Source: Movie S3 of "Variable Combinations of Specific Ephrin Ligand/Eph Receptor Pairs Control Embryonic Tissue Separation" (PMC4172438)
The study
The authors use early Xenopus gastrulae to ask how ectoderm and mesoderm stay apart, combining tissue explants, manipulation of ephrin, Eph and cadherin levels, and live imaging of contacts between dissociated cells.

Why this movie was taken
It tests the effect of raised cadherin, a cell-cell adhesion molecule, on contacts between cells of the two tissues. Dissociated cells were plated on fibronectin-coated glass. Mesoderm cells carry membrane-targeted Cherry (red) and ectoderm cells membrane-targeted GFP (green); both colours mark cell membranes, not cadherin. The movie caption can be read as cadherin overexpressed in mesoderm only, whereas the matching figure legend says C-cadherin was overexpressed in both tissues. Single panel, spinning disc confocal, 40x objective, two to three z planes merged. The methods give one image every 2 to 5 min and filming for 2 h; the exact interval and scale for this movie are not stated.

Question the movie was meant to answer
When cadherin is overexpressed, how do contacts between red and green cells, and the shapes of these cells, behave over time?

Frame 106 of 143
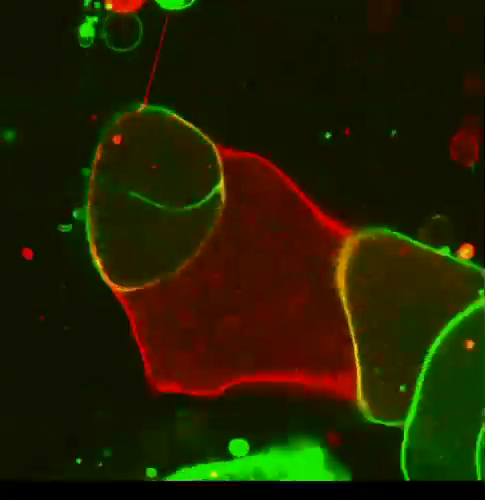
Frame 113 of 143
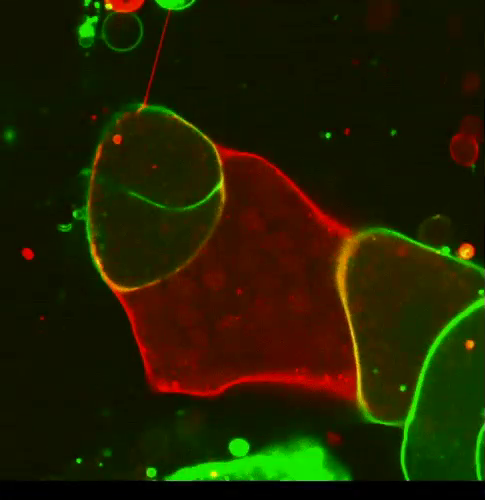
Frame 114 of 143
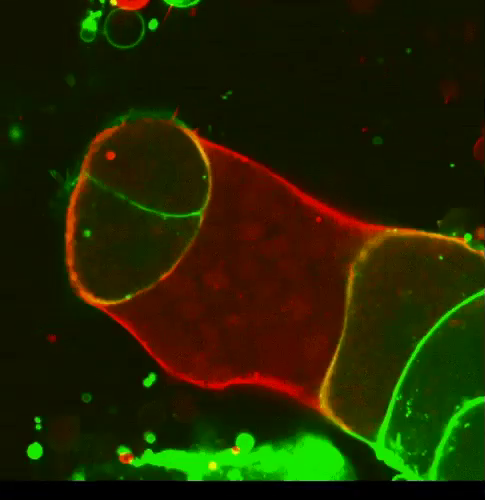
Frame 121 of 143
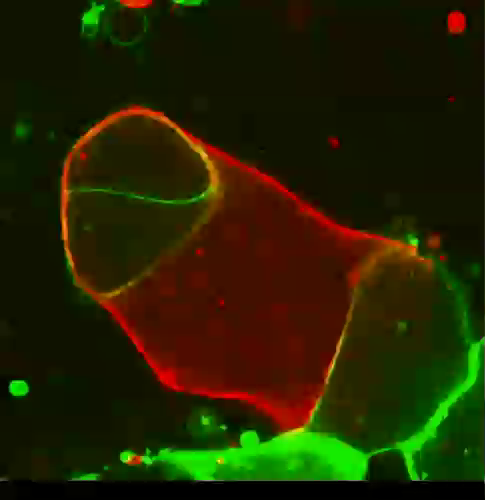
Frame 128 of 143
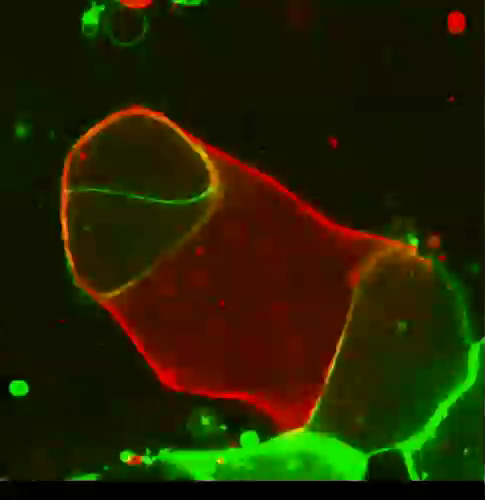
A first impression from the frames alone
Mesoderm membrane nearly encircles the ectoderm pair and then partly uncovers it: incomplete, entosis-like cell-in-cell wrapping?. Seen: Cherry extends from the contact around the pair's outer margin (106), becomes a thick band (114) and a nearly closed ring (121-134), then is weak on one upper margin (136-143). Known: in other systems, cadherin adhesion plus RhoA/ROCK contractility can drive a stiffer cell into a softer one (entosis), and ectoderm is the stiffer tissue here (cited in the notes). Inference: raised cadherin may not just hold the contact but push the pair toward partial engulfment, with mesoderm as the outer cell. Transferred membrane or a thin underlying sheet could look the same.

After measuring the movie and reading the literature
Frog mesoderm cell surrounds neighbours, then partly uncovers
With extra cell-adhesion protein, one frog mesoderm cell spreads its membrane around ectoderm cells until it rings them and then partly loses the ring, a surrounding behaviour the source paper already notes and shows.

What could not be tested comes first. There are no z-stacks, bleaching or force readouts, and only one movie with added cadherin, so the ring's three-dimensional form and its cause are open.

The ring itself is real. One mesoderm cell rims 2 of the 3 ectoderm partners seen touching it; the third is largely out of frame and shows no rim. On the left pair the share of free margin carrying Cherry rises from 0.03 (frame 67) through 0.43 (88) and 0.91 (112) to 1.00 (127), then falls to 0.72 (142); the trend survives every threshold tried. Spread therefore begins near 84-91, earlier than the reader said. The movie has 15 distinct images, five of them in the stated window. The right cell was rimmed earlier, 0.31 at frame 37 to 1.00 at 58, and later loses most of it by eye. At frame 67 one is ringed and the other bare in the same image, which argues against colour bleed or a global focus change.

Is it a side wrap or a sheet above or below? A sheet is favoured, modestly. Red haze spreads over the pair and ectoderm ruffles project beyond the rim. But the haze leads the rim, barely falls when the rim recedes, and the red-green offset changes sign with the direction the margin faces.

Entosis is not needed. No closed vacuole is seen and the cover partly withdraws. A soft cell cupping a stiffer one is expected from unequal tension: mesoderm tension is 2-3 fold lower, and low-tension Shirin ectoderm cells engulf wild-type ectoderm to various degrees. Partial engulfment with mesoderm outside is supported; inward pushing by ectoderm is untested.

Control and blebbistatin movies have red on at most 2.0% and 2.8% of ectoderm free margin, six frames each. This fits a cadherin effect, but with one movie each, differing in display scaling and cell grouping, it does not establish one.

The paper already reports it. The Figure 5C legend says that with C-cadherin in both tissues 'mesoderm cells tended then to surround ectoderm cells', and its 56 min panel shows this very pair inside the ring. Surrounding is not counted there; detachments are. What is left is the gain and partial loss over time. A link to cell division rests on one apparent division, and the haze was already falling beforehand. Scoring cover in z-stacks across many pairs, with and without added cadherin, would test it.

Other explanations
1. Entosis-like invasion, ectoderm pushing in (about 7%; force not measured). For: cadherin adhesion and a stiffer inner cell fit. Against: ectoderm ruffles remain outside the rim, no closed vacuole seen, the rim recedes. Cupping alone also fits unequal tension.
2. Mesoderm membrane transferred to ectoderm (about 8%; bleaching not possible here). For: Eph/ephrin contacts transfer membrane patches (abstract); red spot inside the pair. Against: smooth rim joined to the body, brighter than the contact, dropping from 196 to 89 in one image step.
3. Focus change revealing a sheet already there (about 10%). For: haze precedes the rim in both partners; section area and sharpness vary. Against: coverage climbs over several images; in the same image, frame 67, left is 0.03 and right 0.98.
4. Colour bleed or compression (<2% for the rim itself). Against: bright green margin at 67 with almost no red, at all thresholds. It remains a real limit on the offset measurement.

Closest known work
Nearest: PMC4172438 (source, opened): same pair, same surrounding stated and shown. Left as new: only its gradual gain and partial loss, and the earlier rim on the right cell.
PMC7815211 (opened, passages): Shirin-expressing, low-tension ectoderm cell engulfs a wild-type ectoderm cell to various degrees; mesoderm tension 2-3 fold below ectoderm. Same soft-cell-outside logic; no mesoderm cell or added cadherin in those doublets.
PMC5537356 (opened, passages): ectoderm/mesoderm doublets with curved interfaces; cadherin overexpression; no ring in the passages read.
PMC3046958 (opened, passages): ephrinB/EphB repulsion at the same boundary; no surrounding in the passages read.
PMC12524069 (opened, passages): entosis in cancer cells, stiffer inner cell; full internalisation, unlike here.
PMC6781437 (abstract only): Eph/ephrin trogocytosis.

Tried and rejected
A check interior-red fractions after frame 82 were discarded because the background box fell on bright cells (background red up to 35); redone with masks in a check. Interior haze in S1 and S2 reads 0 because black level is clipped, so it is not used as a negative. My first reading of the red-green offset as proof of a sheet under or over was narrowed after a check showed its sign depends on facing. Double-positive pixel counts were replaced by the free-margin measure in a check. Searches in checks gave no closer match; those in 22, 24 and 35 led back to the same laboratory's papers.

